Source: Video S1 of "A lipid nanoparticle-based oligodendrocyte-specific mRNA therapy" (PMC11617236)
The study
The authors test LUNAR, a lipid nanoparticle containing an ionizable lipid (ATX), as a carrier of mRNA into brain cells. They inject it into mouse brain and add it to primary rat cultures of neurons, astrocytes, oligodendrocyte precursor cells and oligodendrocytes, and ask which cell types make the encoded protein.

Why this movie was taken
It is a time-lapse of one cell type in the culture tests; a companion movie shows neurons. File order and content point to the oligodendrocyte movie. The cells are primary oligodendrocytes differentiated from precursors of newborn Sprague-Dawley rat cortex, treated with LUNAR carrying EGFP mRNA (0.2 µL per well is given for the culture tests). Single panel, green channel only: green reports EGFP protein translated from the delivered mRNA; there is no second marker. The culture tests used a BZ-X710 fluorescence microscope, presumably also used here. The yellow clock runs from 0:00 to 13:15, read as hours:minutes (unit not printed). No scale bar; magnification not stated.

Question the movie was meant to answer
Do cultured oligodendrocytes produce EGFP after nanoparticle treatment, and if so, when and in which cells of the field?

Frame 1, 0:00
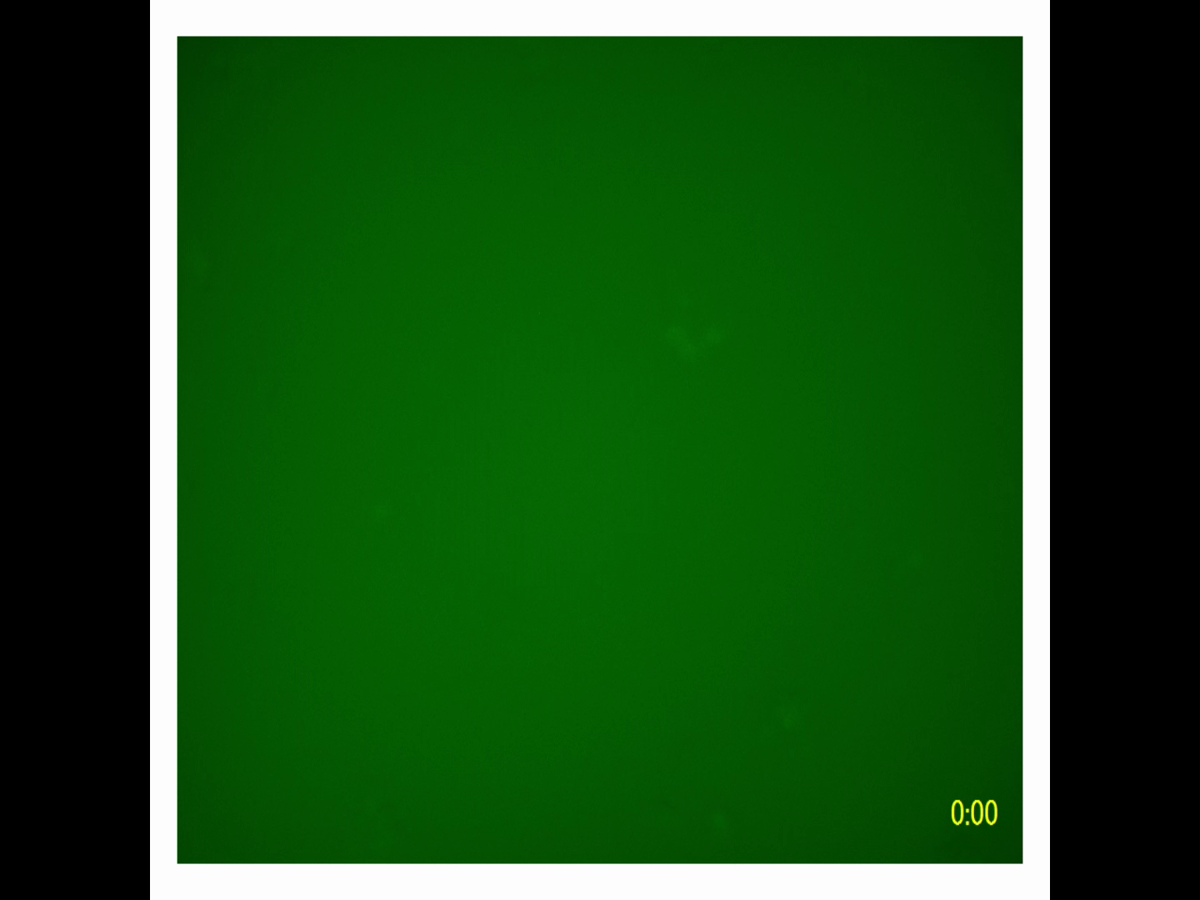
These cultured oligodendrocytes are probably not yet making detectable EGFP: the field holds only diffuse background, with no cell body or branched process standing out. Oligodendrocytes are the brain's myelinating glia; after differentiating from precursors they largely stop dividing and extend branching processes and membrane sheets. LUNAR asks their own machinery to do the reporting. From work on other lipid nanoparticles, cells take up particles by endocytosis, acidifying endosomes protonate the ionizable lipid, and a small fraction of the mRNA escapes into the cytosol. Ribosomes there can translate it without nuclear entry, so a non-dividing cell is no barrier. EGFP must then fold and mature its chromophore, so fluorescence lags behind uptake and reports the whole chain rather than particle entry.

A few faint patches, including a small cluster above the centre, are barely brighter than their surroundings. They are probably autofluorescent cells or debris, although weak early EGFP cannot be excluded, especially since the interval between dosing and clock zero is not given. The even glow, dimming at the edges, is medium and illumination background rather than expression. Without a second marker, silent oligodendrocytes are invisible, so this frame gives a baseline but neither cell number nor identity. The test is which cells emerge from it, and when.

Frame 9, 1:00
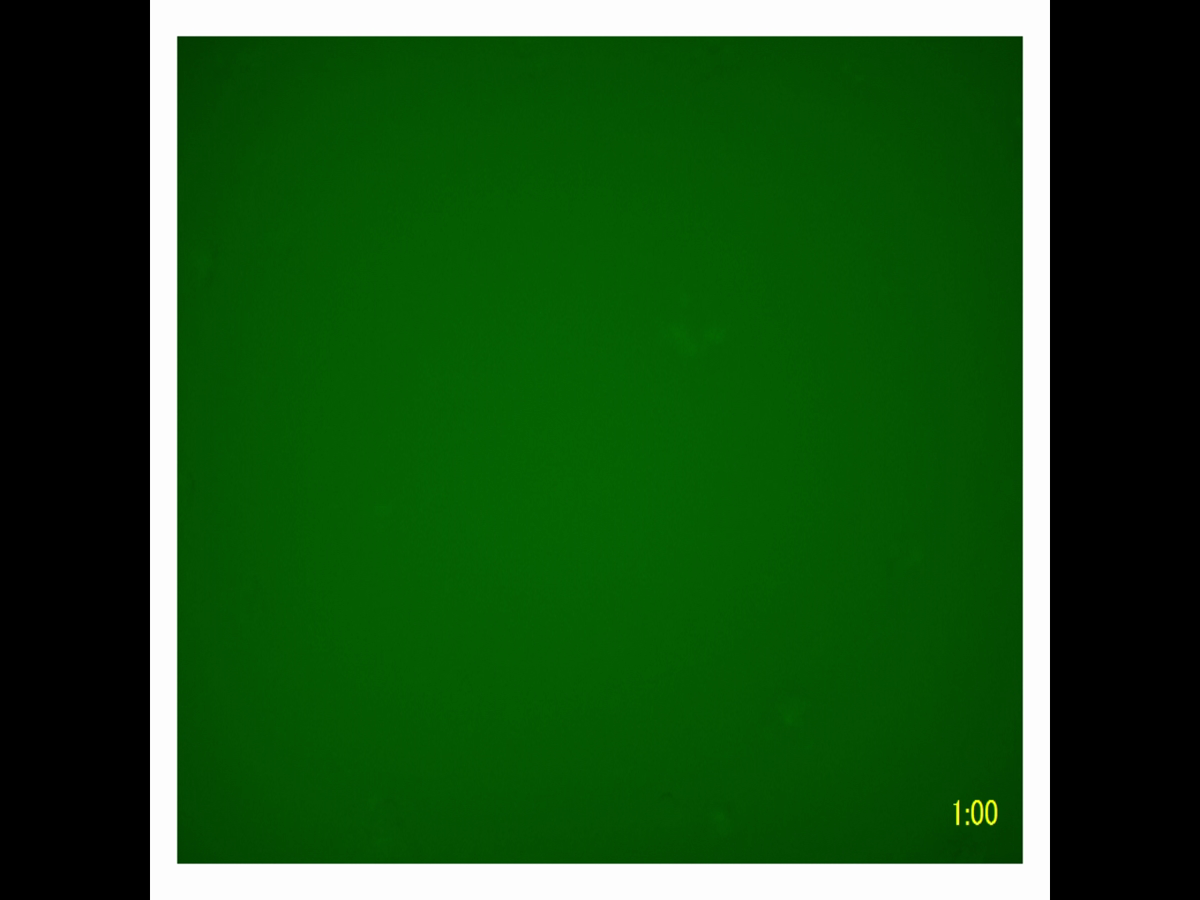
The oligodendrocytes still show no detectable EGFP after the first hour: no cell body or process has emerged from the background, and the faint patches, including the cluster above the centre, stay in place without a sustained gain in brightness. Their steadiness favours autofluorescent cells or debris over early expression, since ongoing translation should make a cell brighten progressively, although an hour is short and very slow accumulation could hide under the background.

The silence does not mean the particles have failed to enter. In other cell types, lipid nanoparticle uptake and endosomal escape occupy the first minutes to hours, and newly made EGFP needs further time to mature and build up above the medium's glow. The cells are therefore probably somewhere in those hidden steps, but this movie cannot say which one, and it cannot yet separate a delay from a lack of delivery.

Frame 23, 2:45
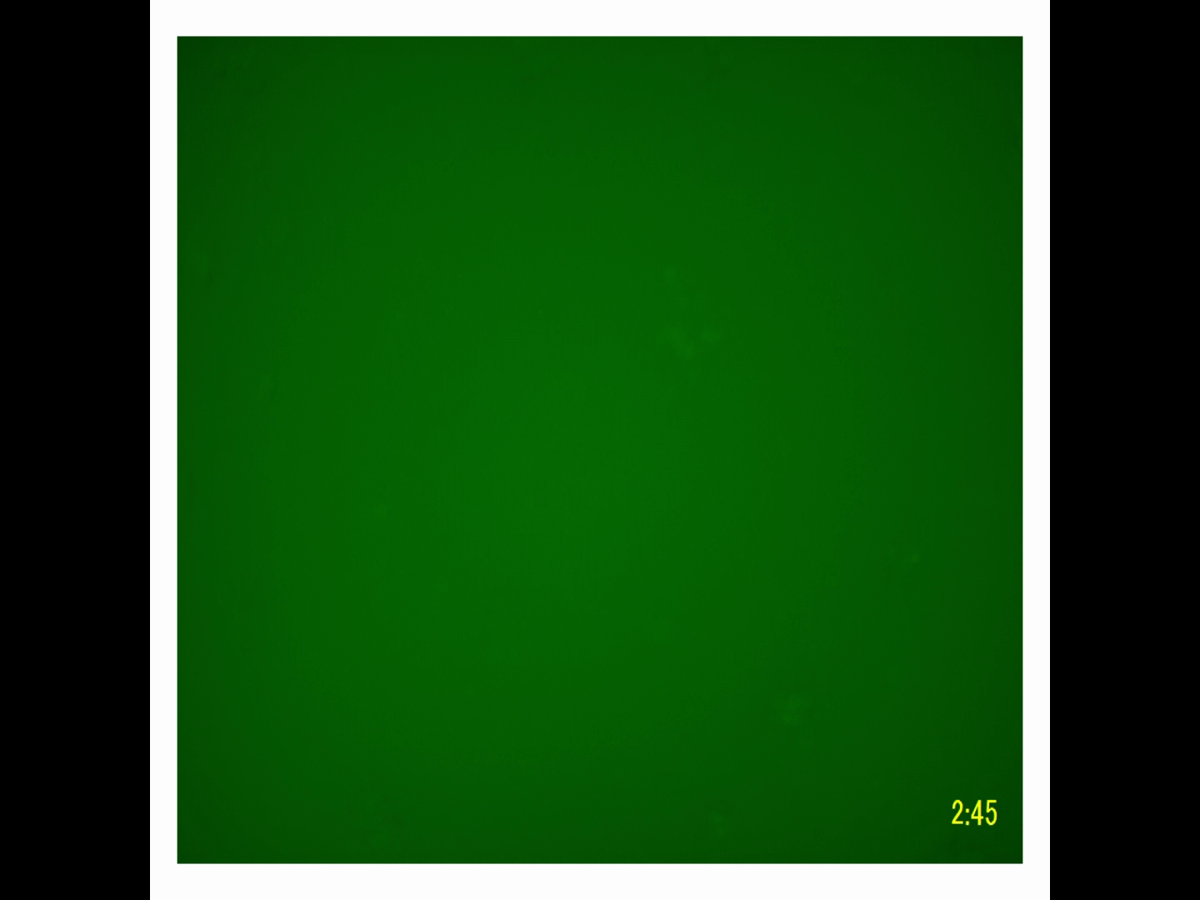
The first one or two oligodendrocytes have probably begun to make detectable EGFP by 2:30 to 2:45. The speck just above the central cluster stays at baseline to about 2:15, then gains in two successive steps to several times its usual fluctuation. The patch low on the right rises with it, more gently. Locally rising signal at two fixed sites fits translation and chromophore maturation better than noise, although the background also lifts slightly at 2:45 and no process is visible. The main cluster and the small point toward the right edge stay level, as autofluorescent cells or debris would.

Most cells are still silent, but that does not show that delivery failed. In other cells, lipid nanoparticles damage endosomes within an hour (PMC12217163), and GFP from mRNA lipoplexes appears on average about three hours after dosing, with a spread of about an hour and a half (PMC4169511). The remaining cells are probably limited by endosomal escape or by the amount of mature EGFP accumulated, which this single channel cannot separate.

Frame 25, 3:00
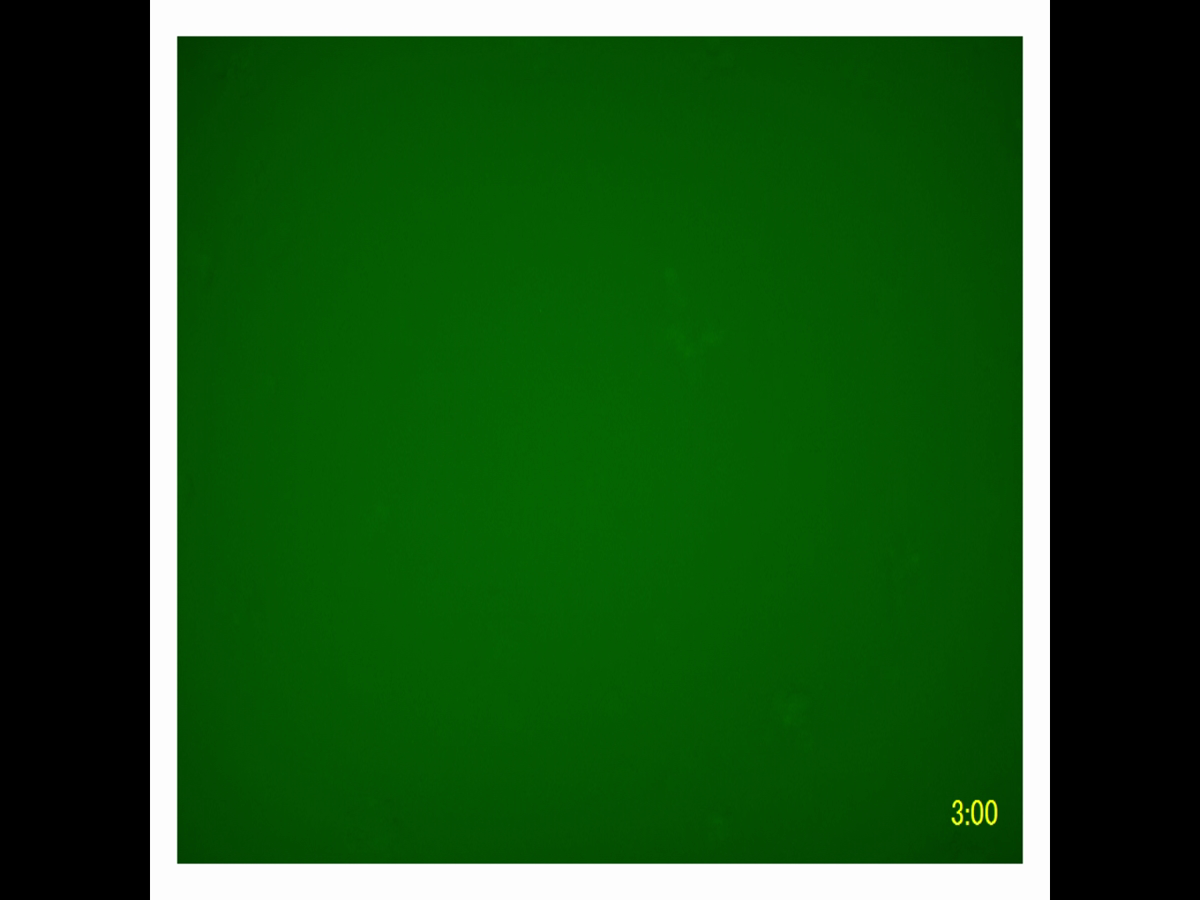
A few oligodendrocytes are probably now accumulating EGFP, still at a very low level. The speck above the central cluster gains again by 3:00 and the low patch on the right edges up, while the surrounding glow is slightly dimmer, so the rise is local rather than a lift of the field. A few more sites, including the lower part of the cluster, begin to edge above their baseline, but each needs further steps before it counts. The point toward the right edge does not grow.

Repeated gain at the same place separates the speck from inert debris, which should hold level. The cells' output is small: ribosomes have probably been translating for only a short time, and chromophore maturation hides the newest protein. No process is visible, so the filling of a cell's shape by soluble EGFP has still to be shown.

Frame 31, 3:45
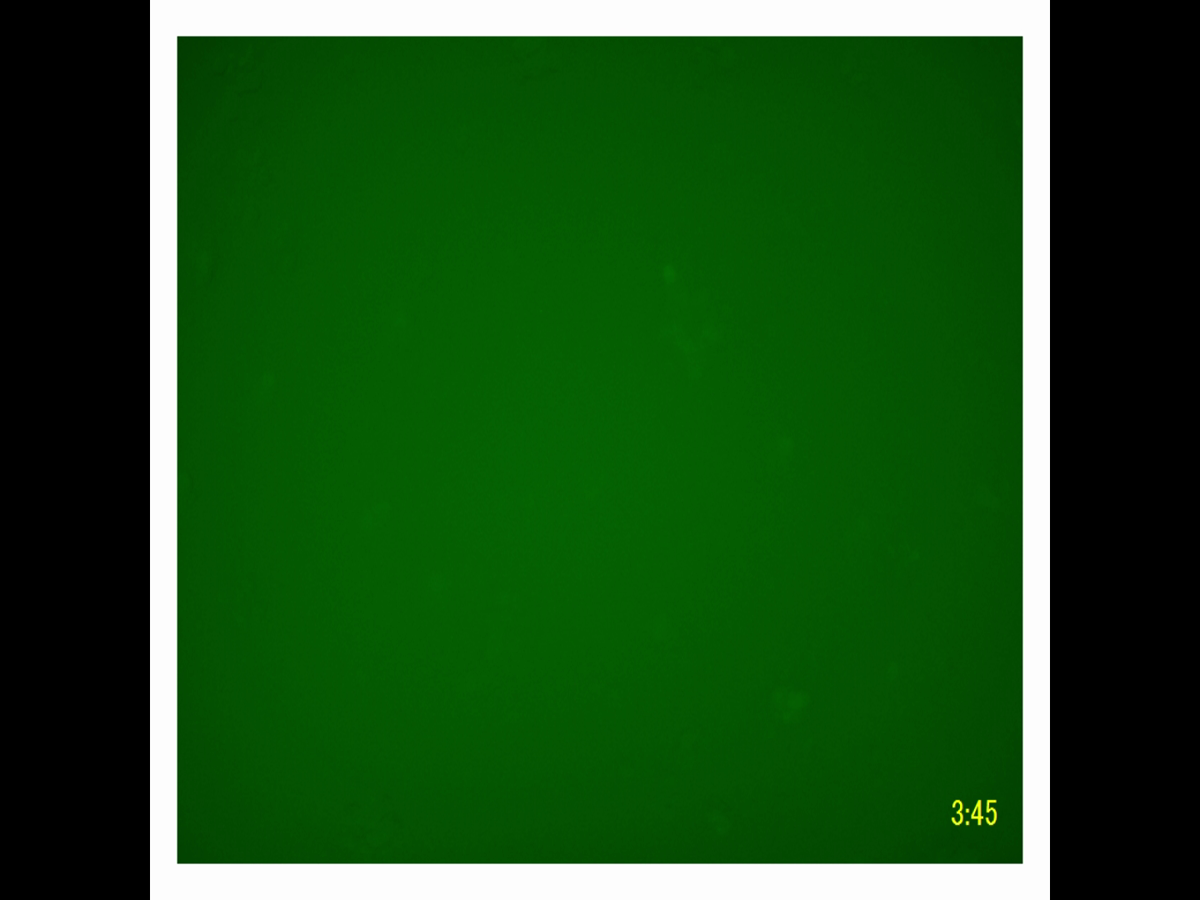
More cells are now accumulating EGFP. The speck above the central cluster nearly doubles its excess over background from 3:00 to 3:45 and the low patch on the right doubles, while the surrounding glow does not rise. This is what continuing translation and chromophore maturation should produce. Weak gains also appear at about ten other scattered sites, including the far left, lower left and right of centre, so onset is spreading through the field rather than confined to two cells.

Most of the central cluster does not brighten in step, but its lower body does, so an expressing cell probably lies against weaker cells or autofluorescent material. The point toward the right edge holds level rather than growing, which weakens its case as an expresser. Such unevenness probably reflects differences between cells in uptake, endosomal escape or translation. Without visible processes the spots cannot be identified as oligodendrocytes by shape.

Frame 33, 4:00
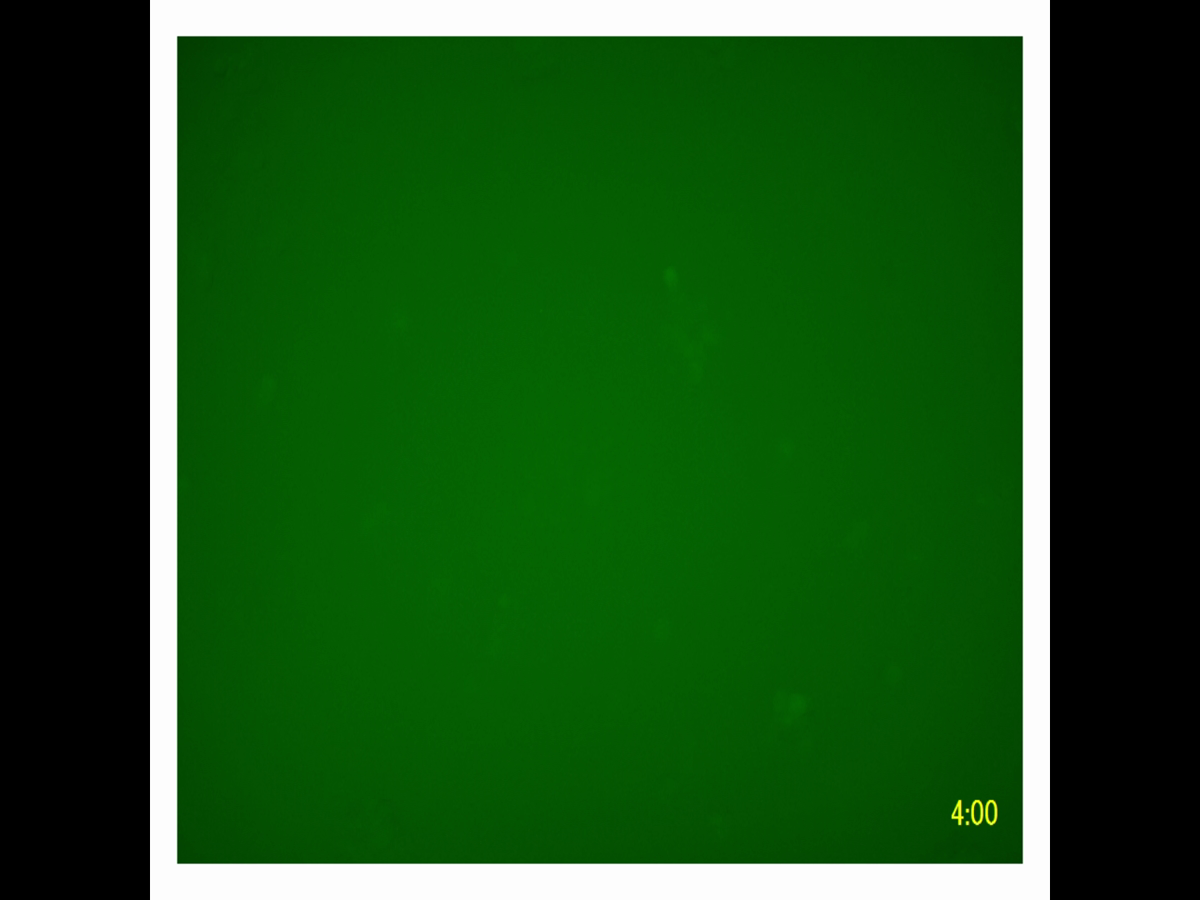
Oligodendrocytes that have begun to express keep accumulating EGFP, most clearly where the same sites keep gaining. The speck above the central cluster brightens again by about a third, and one small rounded body stands out within the low patch on the right. The lower body of the cluster gains further and looks elongated, perhaps a cell body with a short extension or two neighbouring cells. The faint spot at far left rises too, so it now counts as a candidate expresser.

The background also lifts by a few per cent, too little to explain these local gains, while the weakest sites near the lower and right edges stay about level. The staggered onset suggests that each cell crosses the detection limit at its own time, depending on how much mRNA escaped its endosomes and when. The processes are still too faint to identify oligodendrocytes by shape.

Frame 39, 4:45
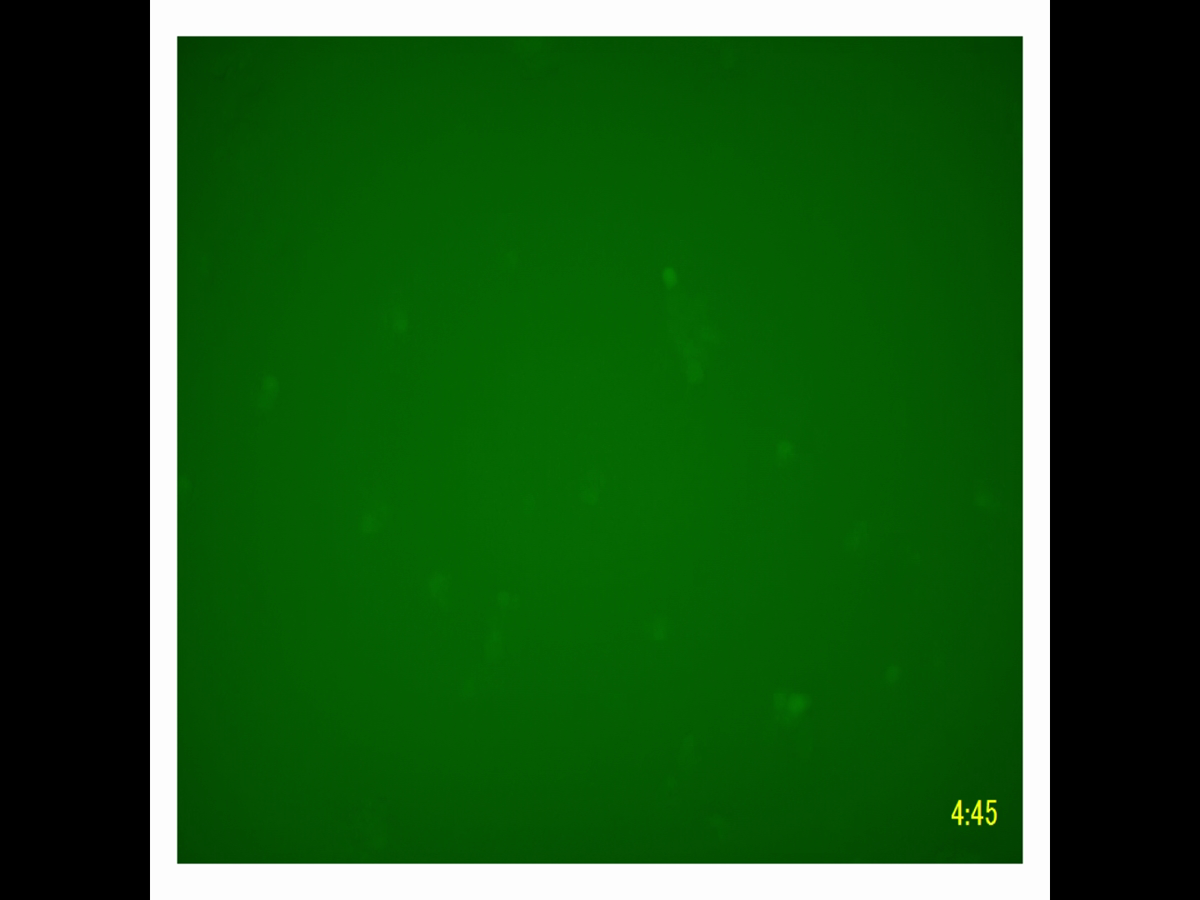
Oligodendrocytes across the field are now accumulating EGFP: about two dozen separate sites stand above a background that has barely changed. The early bodies above the cluster and low on the right keep gaining, while faint candidates at left, right of centre and in the lower half become distinct compact bodies, mostly by 4:30 and more clearly by 4:45. Summed over these cells, the signal above local background more than doubles from 4:00 to 4:45. Gains this large at fixed sites show real protein accumulation, although sharper focus may add a little.

Most of these cells crossed the detection limit within about two hours of one another, which suggests similar times of uptake and a similar delay through escape, translation and chromophore maturation. Their unequal brightness probably reflects different amounts of cytosolic mRNA. Signal is clearest in probable cell bodies, where the cytoplasm is thickest; thin processes would hold too little EGFP to show yet, so shape still cannot confirm identity.

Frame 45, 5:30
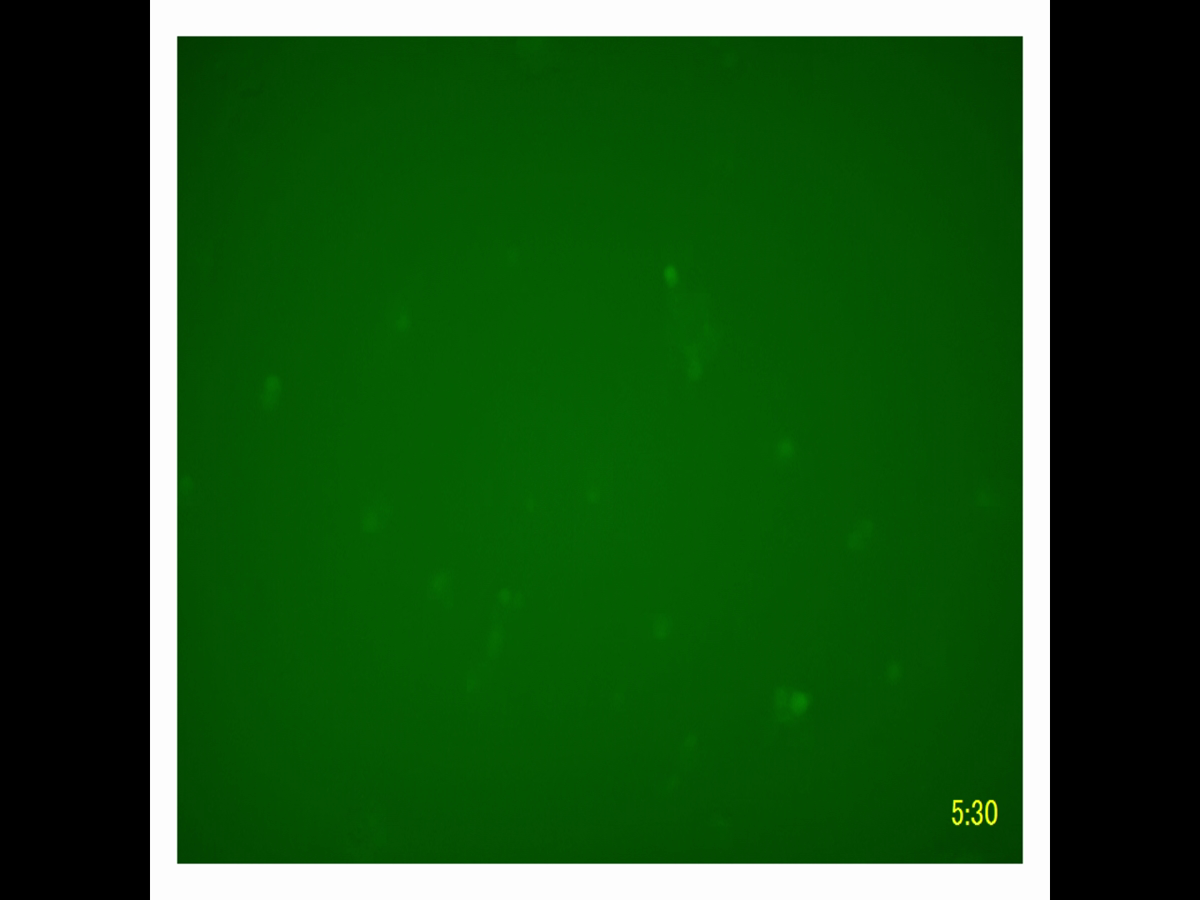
The oligodendrocytes keep accumulating EGFP, with the established cells strengthening steadily and a few dim ones joining. The early body above the cluster gains about 40 per cent over its local background and the bright body low on the right more than half, while the body at far left becomes better defined and elongated. The general glow dims by about five per cent at 5:30, and the cells rise against it, so the gain reflects ongoing translation and chromophore maturation rather than illumination.

The early leaders staying ahead is consistent with lasting differences in cytosolic mRNA or translation rate, although earlier onset alone would also give a lead. Low on the right, the bright body sits beside a dimmer one, perhaps two neighbouring cells with unequal delivery. Most of the central cluster stays diffuse while its lower body sharpens, so the cluster probably mixes an expressing cell with weaker cells or autofluorescent material. No branched processes are resolved yet, so the cells' identity still rests on the culture rather than their shape.

